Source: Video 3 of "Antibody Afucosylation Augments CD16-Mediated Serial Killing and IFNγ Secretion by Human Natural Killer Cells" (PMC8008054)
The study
The authors coat CD20-expressing human B-cell lines (721.221 or Daudi) with an IgG1 anti-CD20 antibody or its afucosylated version, which binds the NK-cell Fc receptor CD16 more strongly, and film how primary human NK cells from blood donors interact with these targets.

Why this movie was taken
It is one of the example movies of individual NK cell-target interactions in fibronectin-coated microwells (450 × 450 µm), mixed at one NK cell to three targets. NK cells (Calcein Red-Orange) are shown in blue, opsonized targets (Calcein Green) in green, and dead cells (To-Pro-3) in red, over brightfield. Confocal imaging, 20x objective, one image every 3 min; the printed clock (hours:minutes) runs from 00:00 to 02:12. Single enlarged region, no scale bar visible. Which target line and which antibody version are used here is not stated.

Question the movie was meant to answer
How does an NK cell behave towards the targets around it over time, which contacts does it make or break, and what happens to each target?

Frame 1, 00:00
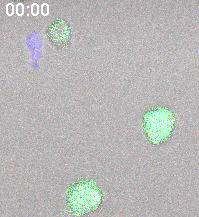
A single NK cell is hunting among three antibody-coated B-cell targets. In antibody-dependent cytotoxicity, CD16 on the NK cell binds the Fc ends of anti-CD20 IgG1 clustered on the target. Signalling through ITAM-bearing adaptors then strengthens integrin adhesion, remodels actin into a synapse and brings lytic granules to the contact, where they release perforin and granzymes. Removing fucose from the Fc tightens CD16 binding, so the experiment asks how that changes the finding, holding, killing and leaving of targets; which antibody is used here is not stated. Live cells retain calcein, so its loss reports a leaking membrane, while To-Pro-3 entry marks death.

At the start no lytic contact is evident. The NK cell is elongated, broad at one end and tapering at the other, the polarised form of a lymphocyte crawling on fibronectin, although one frame cannot give its direction. It lies beside the smallest target, with a narrow gap apparently still between them; the other two targets are several cell lengths away. All three targets hold calcein and none shows clear To-Pro-3, so all appear alive. The nearest is dimmer, probably from weaker dye loading, smaller volume or a different focal height, though earlier damage cannot be excluded.

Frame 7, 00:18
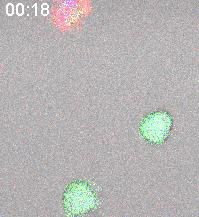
The NK cell has made its first contact and probably its first kill. By 00:03 it has rounded up against the nearest target, and by 00:06 it has crawled around that target without letting go. To-Pro-3 first appears in the target at 00:09, about six minutes after contact was first seen, then intensifies as the cell swells, becomes ragged and loses most of its calcein. Such fast permeabilization fits perforin pores delivered at a CD16-triggered synapse, with water and ion influx causing lysis; death-receptor killing is usually slower. Granule release is not visible, and this target's initially weak calcein means earlier damage remains possible.

Death does not end the contact. From 00:12 the NK cell moves away with the corpse following, probably towed by persistent CD16-Fc and integrin bonds. Their overlap at 00:18 prevents judging whether the NK cell itself takes up To-Pro-3. The two untouched targets only change shape and keep their calcein, arguing against general toxicity.

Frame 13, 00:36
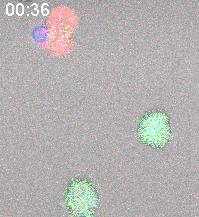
The NK cell is still holding its dead target, about 27 minutes after To-Pro-3 first entered it, and has not started on another. The pair comes back toward the middle of the area while the NK cell shifts from one end of the corpse to its flank, where it sits as a compact, rounded body by 00:33. The exposed NK cell keeps its calcein and shows no clear To-Pro-3: it appears to have survived its own attack.

Letting go is common but not automatic. In a similar microwell assay about 60% of NK cells detached from antibody-coated targets they had lysed, and only about 20% did when shedding of CD16 was inhibited (PMC6122987). Here, remaining CD16-Fc and integrin bonds probably still hold, costing time for serial killing. The corpse spreads into two lobes, probably ballooning of membrane no longer anchored to cortical actin, with a little calcein left centrally.

Both untouched targets stay bright and To-Pro-3-negative. The lower one extends faint, short-lived protrusions at 00:21 and again at 00:30, which suggests an active cytoskeleton.

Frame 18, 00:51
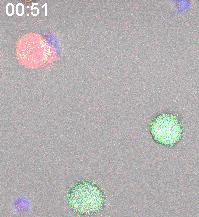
The NK cell still has not let go, about 42 minutes after its target took up To-Pro-3, but the contact is mobile. It moves from one flank of the corpse over the top to the opposite side, ending as a thin crescent pressed along the surface. The residual calcein patch does not circle with it, which favours crawling over rigid rotation of the pair. Probably CD16-Fc and integrin bonds break and re-form as its actin pushes forward, so it moves without detaching. Its calcein falls by about 40% between 00:42 and 00:51 without To-Pro-3 entry. Another NK cell newly in view stays bright, so bleaching is unlikely; flattening, focal height or some dye leakage could explain it.

The corpse's two lobes merge into a nearly smooth sphere by 00:48, as expected if osmotic swelling rounds a body with little working cortex, although tumbling could contribute.

Two more NK cells enter from 00:39–00:42, so the first is no longer alone. The one near the lower target moves inward without clear contact. It already carries more To-Pro-3 signal than either other NK cell, although its calcein is as bright, so it was probably damaged before it arrived. Both intact targets keep their calcein and exclude To-Pro-3: proximity and opsonization alone have not killed them.

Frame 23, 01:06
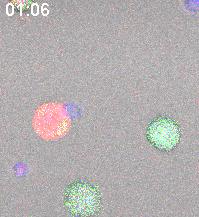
The NK cell remains bound to its dead target, now about 57 minutes after To-Pro-3 entry, and still moves the corpse. It crosses to the far lower side by 00:57, stretches outward as the pair sets off in that direction, then regains the opposite flank. In the step to 01:00 the corpse travels slightly more than its own diameter while the intact targets barely move, which fits towing through renewable adhesions better than bulk drift. The residual calcein patch partly turns with the NK cell up to 00:57 but barely follows its return, so tumbling contributes alongside crawling.

A small To-Pro-3-positive fragment lies beside the NK cell at 01:00 and 01:03, perhaps nucleic-acid-containing debris pulled from the corpse. The NK cell is rounded but still dim at 01:06, making flattening a weaker explanation; its exposed body lacks clear To-Pro-3 and it stays motile, so it is probably alive.

The second NK cell passes the lower target without clear contact, then slows, small and round, with persistent weak To-Pro-3 beside bright calcein, so its membrane is probably already leaking slowly. Both intact targets exclude To-Pro-3, but the lower one has lost about 30% of its starting calcein while the other has lost almost none, so its dimming is not bleaching alone. A fourth target, just visible at the field edge, shows mixed calcein and To-Pro-3 from about 00:54; what injured it is out of view.

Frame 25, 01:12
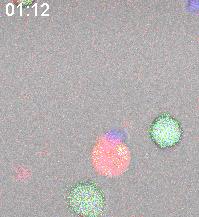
The NK cell is probably towing its dead target again, about 63 minutes after To-Pro-3 entered it. At 01:09 it stretches out from the corpse, and by 01:12 the pair has jumped about one and a half corpse diameters in that direction while the intact targets hardly move, a burst consistent with actin-driven migration on fibronectin. The NK cell then sits behind the corpse, with the residual calcein patch turned the same way, so this step looks largely like the pair swinging round together. A To-Pro-3-positive fragment stays near the NK cell, probably tethered corpse debris.

The second NK cell appears to have died. It still holds most of its calcein at 01:09, but by 01:12 only a trace is left and a faint, ragged To-Pro-3 signal remains in the same place. It carried weak To-Pro-3 ever since it came into view and made no visible target contact here, so intrinsic fragility or earlier damage is likelier than a failed attack.

The corpse now nearly touches the lower target, but the NK cell is on its far side. Both intact targets keep calcein.

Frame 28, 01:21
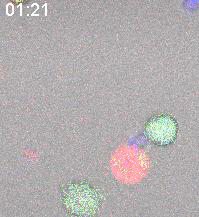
The NK cell has probably engaged a second target without releasing the first, about 72 minutes after that target took up To-Pro-3. It stays on the corpse through 01:15, shifts to the flank facing the right-hand target by 01:18, and by 01:21 stretches between them as a two-lobed body, one part on the corpse and the other apparently touching the live cell. The corpse follows as this gap closes, and the live target also shifts slightly inward. As the NK cell moves toward the live target, the corpse's residual calcein patch turns the same way by a smaller angle, so crawling over the corpse and rolling of the pair probably both contribute.

Holding the corpse has therefore not stopped the NK cell from reaching another target. Fresh CD16 engagement could build a second synapse if enough receptor and granules remain, but one frame of contact cannot show signalling. This target keeps its calcein and shows no clear To-Pro-3, as does the lower one, now left behind.

The second NK cell remains a small To-Pro-3-positive remnant with traces of calcein that shifts position, probably drifting.

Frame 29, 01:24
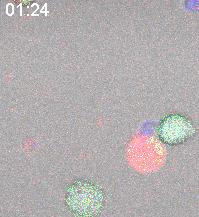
The NK cell now bridges both targets, and because its link to the live one has lasted into a second frame, a real adhesion is likelier than a chance brush. Its rounded main body stays on the corpse, while a thinner extension reaches the live target's near flank. Corpse, NK cell and target all shift the same way, with the corpse closing up until it almost touches the target. That fits a mechanically linked trio, although the target could be crawling by itself with the others pulled along, or being pushed.

The live target has become pear-shaped, its narrow end pointing away from the NK cell. This probably reflects its own cortical actin polarising, or tension from the contact, and is not evidence of lysis: it keeps its calcein and shows no clear To-Pro-3 at least three minutes after apparent contact. The first target took about six minutes, so a lethal hit cannot be excluded yet. The lower target also remains intact.

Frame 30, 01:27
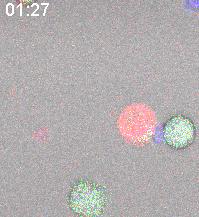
The NK cell has drawn itself between its two targets, now pressed as a short, flattened body against the live one while still holding the corpse. This contact has persisted for a third frame and appears broader than the thin extension of 01:24, as expected if CD16 and integrins are spreading an adhesion there, though synapse formation cannot be seen. The corpse swings around the NK cell, and its residual calcein patch turns by about the same angle, so the NK cell probably kept its grip on one site and pivoted the corpse rather than crawling over it.

The live target stays nearly in place and has changed from pear-shaped to round. It probably relaxed or lost its cortical polarity; contact-triggered rounding is possible, but this is not lysis. It lacks clear To-Pro-3 six minutes after apparent contact, about the delay before the first death, but its calcein is roughly a tenth dimmer than at 01:21, a dip not shared by the lower target. That may be the start of injury or only a change of focal height. The lower target is intact.

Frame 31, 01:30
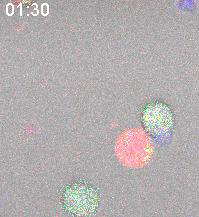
The NK cell is widening its hold on the live target while keeping its dead one, and that target may now be starting to leak. From a thin body squeezed between the two, the NK cell has become a broader cap under the live cell, partly overlapping it, as expected if CD16 and integrins keep recruiting actin to spread the contact; overlap in depth could exaggerate this. The trio has folded from a line into a bend, with the live target swinging around the NK cell until it almost touches the corpse. The corpse's residual calcein patch turns by about the same angle as the NK cell's position on it, again suggesting a fixed grip that acts as a hinge.

The target has lost about a fifth of the calcein it held at 01:21, while the lower, untouched target has not dimmed over those nine minutes. A first faint rise in To-Pro-3 spreads over its body, and its outline is rougher, possibly from ruffling or early blebbing. Limited perforin damage, partly resealed, would fit such a weak early leak, although one frame cannot establish it. If it is injury, it begins about nine minutes after apparent contact, somewhat later than in the first target.

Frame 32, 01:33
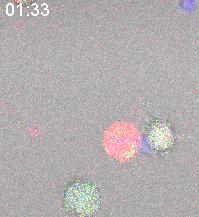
The second target is now being injured, about 12 minutes after the NK cell apparently first touched it. Its bright body has contracted inside a ragged, dimmer rim, with small bleb-like pieces around its edge and a wisp of material trailing from the side away from the NK cell. The lower, untouched target stays full-sized and well loaded with calcein, so a general focus shift is a less likely cause.

Granzymes entering through perforin pores can activate caspases, and caspase-cleaved ROCK1 makes the cortex contract and bleb (PMC11139034). That would be a more apoptotic start than the first target's rapid swelling, perhaps from a smaller lytic dose. To-Pro-3 is already faintly but clearly present across the body, more than in any intact target, while much of the calcein is still held. The membrane is therefore leaking slightly as blebbing begins, so this is not a purely apoptotic course with a late membrane failure.

The NK cell has drawn back into a compact wedge between its two partners, so the cap seen at 01:30 did not keep spreading. The corpse's residual calcein patch turns the same way as its contact site, again suggesting a held grip.

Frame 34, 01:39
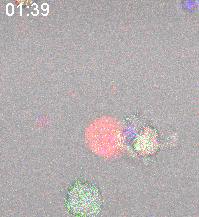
The second target is probably dying, its membrane leaking more as it breaks up 15–18 minutes after the NK cell apparently touched it. Its calcein-rich body stays small while pale blebs balloon around it, and a separate piece sits beyond the side away from the NK cell. To-Pro-3 rises at both 01:36 and 01:39, mainly away from a remaining calcein-rich patch near the NK cell. Blebbing with a slow, partial leak fits granzyme-driven death, in which caspases and actomyosin contraction break up the cell, combined with modest perforin damage to the membrane. A smaller perforin dose would fit, though dose is not visible.

The NK cell stays wedged between both victims, so it has probably killed serially without releasing the first. All three shift together toward the corpse's side, and the corpse's calcein patch again turns with the contact. The NK cell's calcein is about as bright as in the preceding frames; a slightly mixed signal at 01:39 is probably overlap with blebs and corpse, though early To-Pro-3 entry cannot be excluded. The untouched lower target remains intact.

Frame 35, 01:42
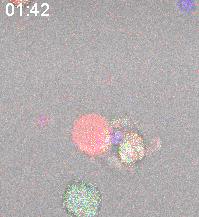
The second target's membrane is now leaking more widely, and its death looks increasingly secure about 21 minutes after apparent contact. To-Pro-3 speckling reaches across most of its body, while calcein persists mainly toward the NK cell's side. The body has stopped shrinking and may be slightly larger, perhaps as water enters through a failing membrane, though a tilt could also explain this. Blebs still surround it, and the detached piece on its far side now has a faint To-Pro-3 tint, suggesting nucleic-acid-containing debris. This partial, gradual leak again contrasts with the first target's rapid lysis.

The NK cell is a small, rounded body between both victims, with unchanged calcein and no distinct To-Pro-3, so it is probably alive. All three shift together toward the corpse's side and turn slightly by similar angles, as expected if both adhesions hold; who drives the motion is unclear, and drift may contribute. The untouched lower target remains round and calcein-loaded.

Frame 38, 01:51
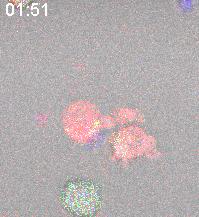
The second target is now dead, and the NK cell has probably let it go while keeping the first corpse. To-Pro-3 fills the target's body and its blebs between 01:45 and 01:51, about 24–30 minutes after apparent contact, leaving little calcein, mainly on the side that had faced the NK cell. The first faint leak came with the blebbing near 01:30–01:33, so full permeabilization took roughly another 20 minutes, far slower than the first target's near-immediate lysis.

The NK cell is still squeezed between both victims at 01:45, but a gap separates it from the second body by 01:51. It then lies on the corpse's lower flank, away from the residual calcein patch, so it probably crawled there. Its hold on the newer victim was shorter than on the older, so release is not simply first-in, first-out; uneven CD16-Fc bonds could explain this. A To-Pro-3-positive neck links the corpse toward the blebs, perhaps stretched membrane or sticky debris.

The NK cell's calcein signal has roughly halved since 01:42, without clear To-Pro-3; flattening over the corpse or dye loss could explain it. The lower target remains intact.

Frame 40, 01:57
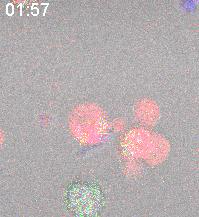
The second target has moved from breaking up to ballooning, the secondary necrosis expected when an apoptosis-like cell is not cleared and its membrane fails. Between 01:51 and 01:57 its ragged blebs swell into smooth, To-Pro-3-filled lobes, one a near-perfect sphere and another merging with the main body. Water probably enters as ion gradients collapse, and membrane no longer held by cortical actin rounds up. Both victims now look alike, though they died at different speeds. The neck toward the first corpse has pinched into a small round vesicle, so it was probably stretched bleb membrane, not a lasting bridge.

The NK cell stays off the second body for three frames, which supports release. It still holds the first corpse about 108 minutes after To-Pro-3 entry, partly overlapping it, then sending a thin, flat process along its lower flank by 01:57. That suggests live crawling, but overlap prevents excluding To-Pro-3 uptake. The lower target, still untouched, keeps its calcein.

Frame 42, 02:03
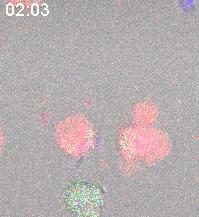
The NK cell is still attached to its first corpse about 114 minutes after To-Pro-3 entered it, and is probably towing it away from the second victim. The corpse moves by about half its diameter, toward the lower, live target, while the second body stays put and the gap between them widens. They no longer move together, which strengthens the case that the NK cell has released its newer victim.

The NK cell's thin process withdraws mostly behind or over the corpse by 02:00. By 02:03 a calcein-positive crescent shows on the flank facing the second body, and a faint process points toward the live target without reaching it. The corpse's calcein patch hardly turns, so the NK cell probably spreads across its surface, using its adhesions to drag it; drift may help. The exposed crescent lacks clear To-Pro-3, supporting survival.

The second body's lobes join more broadly, as expected of slack membrane. The lower target remains calcein-loaded and uncontacted.

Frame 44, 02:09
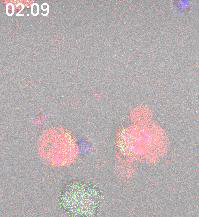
The NK cell is still attached to its first corpse two hours after To-Pro-3 entered it, but the attachment may be narrowing. Its crescent gathers into a compact body by 02:06, then projects outward as a wedge by 02:09, touching the corpse along only one side. Weakening CD16-Fc and integrin bonds could allow this, as could the NK cell simply crawling out from behind the corpse, and no gap has opened.

The corpse continues away from the second victim and toward the live target, with the NK cell trailing. That makes the active dragging I favoured at 02:03 less convincing: pushing is possible, and the second body and live target shift slightly the same way, so drift accounts for part of it.

The wedge holds dim, slightly mixed calcein with a To-Pro-3 speck at its tip, probably debris, though early leakage cannot be excluded. The faint process toward the live target is gone, and that target remains uncontacted and calcein-loaded.

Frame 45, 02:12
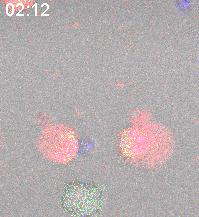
The NK cell ends the movie still attached to its first corpse, about 123 minutes after To-Pro-3 entered it. Its calcein now concentrates in a compact spot away from the corpse, with a dimmer part spanning the contact. The cell body has probably rounded outward while thinner membrane stays anchored by CD16-Fc and integrin bonds, though focal height could contribute. This fits incomplete detachment, but no gap opens. The To-Pro-3 speck at its tip is gone and calcein there is clearer, so the speck was probably debris. The NK cell's calcein is about half its starting level, whereas the intact NK cell near the upper edge has not dimmed, so it may have lost some dye or sit out of focus; without To-Pro-3 it is probably alive.

The corpse no longer approaches the live target, so that approach was not sustained. The second body's lower lobe is no longer distinct and its main body is broader, probably as slack, swollen membranes merge, though tilting could hide the lobe.

The lower target is down to about 40% of its starting calcein but shows no clear To-Pro-3, so it is dimmer yet not visibly lysed. Over 132 minutes, one NK cell probably killed both targets it contacted, releasing only the second, and spared the one it never clearly touched.

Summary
Antibody on the B cells engages CD16 on the NK cell. From other work, this strengthens integrin adhesion and directs perforin and granzymes into the target. In this movie, one crawling NK cell rounds up on its nearest target by 00:03. To-Pro-3 enters that target at 00:09 and it rapidly swells and loses most of its calcein, which fits perforin lysis. The NK cell never visibly detaches. It moves over the corpse's surface and probably tows it, once by about one and a half corpse diameters in three minutes, although drift contributes late in the movie.

At 01:21 it also reaches a second target. That cell loses calcein faster than its untouched neighbour by 01:30, when To-Pro-3 may begin to enter; by 01:33 To-Pro-3 is faintly but clearly present as the cell shrinks and blebs. The leak widens until it is dead by 01:51, a slow, apoptosis-like course with early partial leakage, probably from granzymes plus modest perforin damage. It then balloons as secondary necrosis sets in. The NK cell separates from it by 01:51 but is still on the first corpse at 02:12, probably alive, although its calcein has halved. A third target, never clearly touched, excludes To-Pro-3 while its calcein falls to about 40%. Bleaching alone is unlikely, because the second target dimmed little before it was contacted; slow dye loss is more likely.

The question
The movie answers this partly. The contacts and outcomes are clear: the NK cell makes two lasting contacts, both targets die, and the uncontacted one survives (00:00–00:18, 01:21–01:51, 02:12). The authors likewise label the movie serial killing of two targets without prior detachment from the first. The first contact lasts from 00:03 to the end, about 129 minutes, including about 123 after To-Pro-3 entry. The second ends between 01:45 and 01:51, so keeping one corpse did not prevent another attack.

That this NK cell caused both deaths is probable, because granule release is not visible and the first target began dim. Two other damaged cells had no visible contact with it: a second NK cell that already carried To-Pro-3 when it came into view and lost its calcein by 01:12, and a target at the field edge that is To-Pro-3-positive from about 00:54. The single killer and undisclosed antibody mean the movie cannot show what afucosylation changes.

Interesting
1. The same NK cell's two victims died differently: To-Pro-3 entered one about 6 minutes after contact and it swelled almost at once; in the other a faint leak began at about 9–12 minutes, with shrinkage and blebbing, and took roughly 20 more to become complete. A smaller second lytic dose could explain this, and repeated CD16 stimulation reduced perforin secretion in other work (PMC6122987); the first target's weaker starting condition is an alternative. The difference is clear; the cause is a guess. Perforin staining, LAMP-1 or pHluorin degranulation imaging and a caspase reporter would test it.

2. The NK cell released its newer victim but kept the older. Uneven CD16-Fc bonds or local CD16 shedding could explain this; blocking shedding in a similar assay cut detachment from lysed targets from about 60% to 20% and increased NK cell death (PMC6122987). Retention is clear and release fairly so, but the mechanism is uncertain. Blocking ADAM17, and imaging CD16 and LFA-1 at both contacts, would test it.

3. Both corpses keep a calcein patch; the second victim's lies on the side that had faced the NK cell. The dye may be trapped in organelles or a resealed compartment. Persistence is clear, and corpses in another movie of the same paper keep such patches too, but a link to the synapse is weak because the first corpse's patch does not always match the contact. Organelle markers and calcium imaging of membrane repair would help.

